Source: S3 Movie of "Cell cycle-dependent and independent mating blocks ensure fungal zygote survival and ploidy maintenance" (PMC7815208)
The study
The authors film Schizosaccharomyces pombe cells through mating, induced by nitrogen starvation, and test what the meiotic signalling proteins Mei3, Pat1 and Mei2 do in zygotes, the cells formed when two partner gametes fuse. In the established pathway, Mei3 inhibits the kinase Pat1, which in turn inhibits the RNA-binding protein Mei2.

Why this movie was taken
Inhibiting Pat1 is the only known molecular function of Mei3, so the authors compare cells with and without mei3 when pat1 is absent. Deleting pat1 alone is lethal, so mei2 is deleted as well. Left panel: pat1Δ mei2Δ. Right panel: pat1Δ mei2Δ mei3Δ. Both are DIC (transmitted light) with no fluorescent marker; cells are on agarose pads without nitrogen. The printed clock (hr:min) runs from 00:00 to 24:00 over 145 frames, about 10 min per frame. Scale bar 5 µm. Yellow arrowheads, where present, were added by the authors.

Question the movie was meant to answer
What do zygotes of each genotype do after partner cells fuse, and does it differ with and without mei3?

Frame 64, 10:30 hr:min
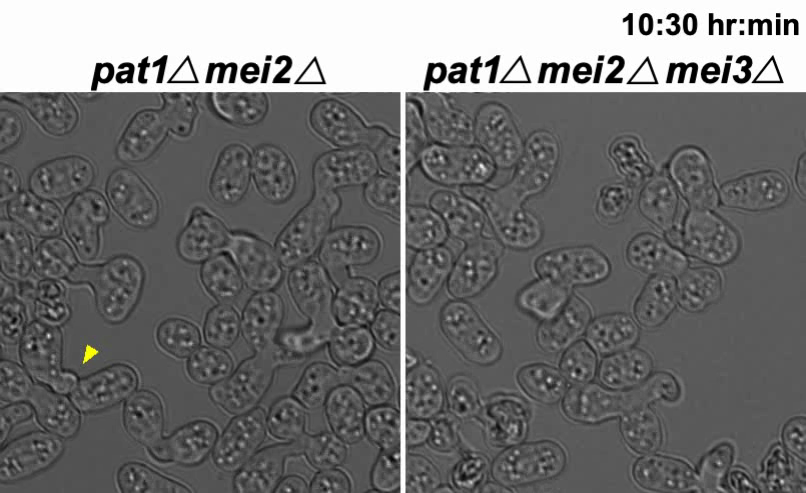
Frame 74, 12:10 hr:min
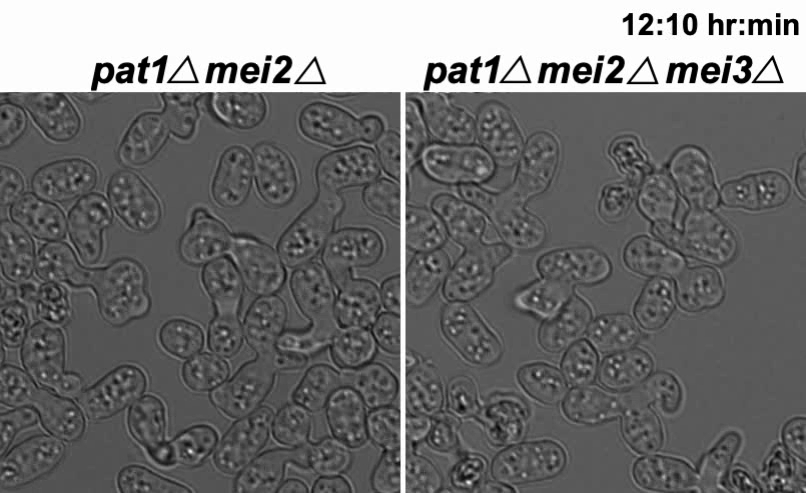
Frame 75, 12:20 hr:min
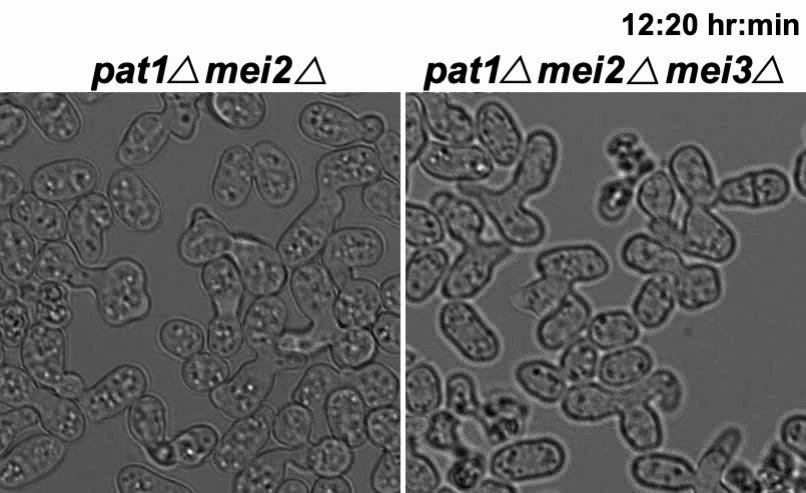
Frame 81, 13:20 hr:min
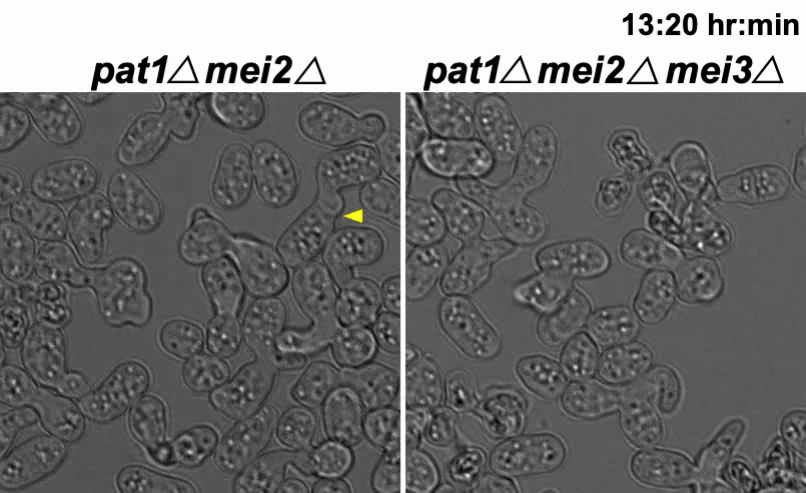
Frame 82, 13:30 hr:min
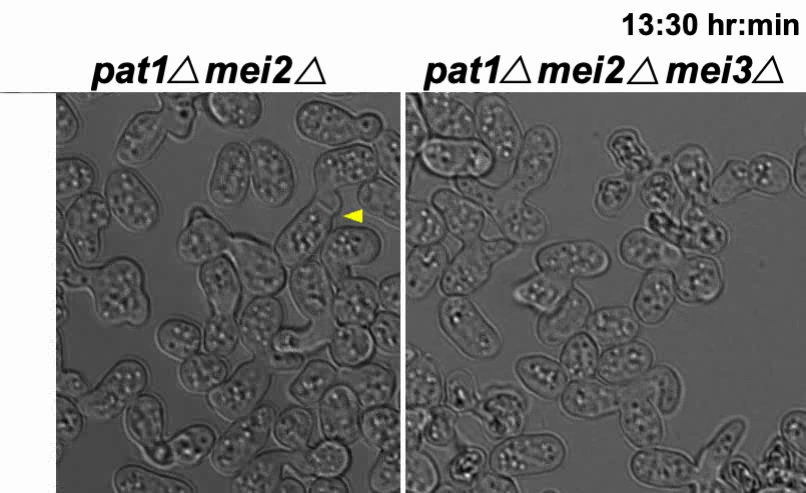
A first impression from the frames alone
Zygotes divide only where mei3 is present, although both strains septate unfused cells. Seen: three pat1Δ mei2Δ zygotes show a cross-line near the fusion neck and then come apart abruptly (about 10:10, 11:20-11:30 and 14:40). No triple-mutant zygote clearly does so by 24:00, although several triple-mutant rods septate and split, so septation machinery works without Mei3. Known: inhibiting Pat1 is Mei3's only described function, and Pat1 is absent from both strains. Inference: Mei3 has a Pat1- and Mei2-independent action that promotes return to the cell cycle specifically after fusion. Small numbers and one field per genotype leave chance open.

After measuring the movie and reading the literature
Fused yeast cells divide only with Mei3
When two starved fission yeast cells fuse and cannot enter meiosis, some of the fused cells divide (3 of 10 in this movie) if they have the protein Mei3, and none did without it (0 of 9), even though Mei3's one known target is missing; the movie alone is too small to prove this, but the authors already report it in larger counts.

This movie alone does not establish the difference. By eye, 3 of 10 clearly fused pat1Δ mei2Δ pairs come apart, against 0 of 9 in the triple mutant; Fisher's test gives p = 0.21, and 0.51 if the lysed triple-mutant zygotes are set aside. What carries the claim is the source paper.

The events themselves are real. The first arrowed zygote has an open neck at 09:50 and is two rounded cells at 10:10, with no clear cross-line in the frames sampled. The second carries a line across the neck by 13:40 and has separated by 14:50. The unmarked upper-edge zygote shows a line from about 10:30 and comes apart at 11:20-11:30. Triple-mutant zygotes lyse, grow projections or persist undivided to 24:00, while unfused rods in the same field septate and split. Many late frames on the right are defocused, and an automatic line measure failed its controls, so the negative is visual.

Other movies agree where they can. With Pat1 present, mei2Δ zygotes divide (S1) and form myosin rings (S2); in mei3Δ mei2Δ the rings seen in sampled frames lie in apparently unfused rods. Replication foci appear in mei2Δ and not in the sampled mei3Δ mei2Δ frames (S9). None repeats the pat1Δ strains.

The paper states the finding outright, in the legend of this movie and in S1A Fig: about 37% against virtually none, n>300. Fig 3B gives the cell-cycle basis: zygotes with Mei3 replicate without Mei2 and Pat1; those without stay at 2C. S1 Table lists the same two strains for S1A, Fig 3B and this movie.

One part of the interpretation fails as worded. Mei3's action is not specific to fusion: constitutive Mei3 breaks starvation G1 arrest in unfused mei2Δ haploids and lowers mating also without Pat1, and the authors conclude that no zygote-specific factor is needed. Fusion matters because it turns mei3 on. The dividing rods were probably past G1 at starvation, which is inference.

Cause and mechanism are not visible here: there is no nuclear marker, and mitosis in these zygotes is inferred from mei2Δ. A Mei3 that cannot bind Pat1 remains untested in what I read. Lysis probably removes some triple-mutant zygotes before they could divide, but does not explain their unreplicated DNA. The finding is already published in its source.

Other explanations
1. Chance in one field: not excluded by this movie (p = 0.21); countered only by the paper's n>300. For the biology about 2%. 2. Triple-mutant zygotes die before they could divide: about 4 of 9 lyse here and lysis is commoner in S1A. It explains part of the deficit in this field and could not be corrected for; against it as the whole cause, intact zygotes remain undivided to 24:00 and DNA stays 2C. About 3%. 3. General septation defect without mei3: against it, unfused rods septate and split and rings form in unfused mei3Δ mei2Δ rods. 4. Mechanical breakage of the neck: against it for zygotes 2 and 3, where a cross-line precedes separation; not excluded by the sampled frames for zygote 1. 5. Defocus hides septa on the right: possible for brief septa; rod septa are visible both in and out of focus (frames 101 and 131).

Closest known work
PMC7815208 (source; opened): same result from the same movie, with quantification and mechanism; nothing is left as new. Not opened, search openings only: PMC5760542 (model of meiotic entry) and PMC6170507 (states that mei2Δ arrests before premeiotic S, unlike the source paper, where many mei2Δ zygotes replicate). Three searches showed no earlier independent report of Pat1-independent Mei3 action; that is a limited search.

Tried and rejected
Kymographs without registration were misplaced by drift. Registered line contrast marked zygote 2 only, missed zygote 1 and gave higher values in undivided triple-mutant zygotes; the rod B line was confounded by neighbours. It failed its positive and negative controls and was dropped. The count test in this field came out non-significant. Fusion-specific action of Mei3 was rejected on the paper's ectopic-expression data.

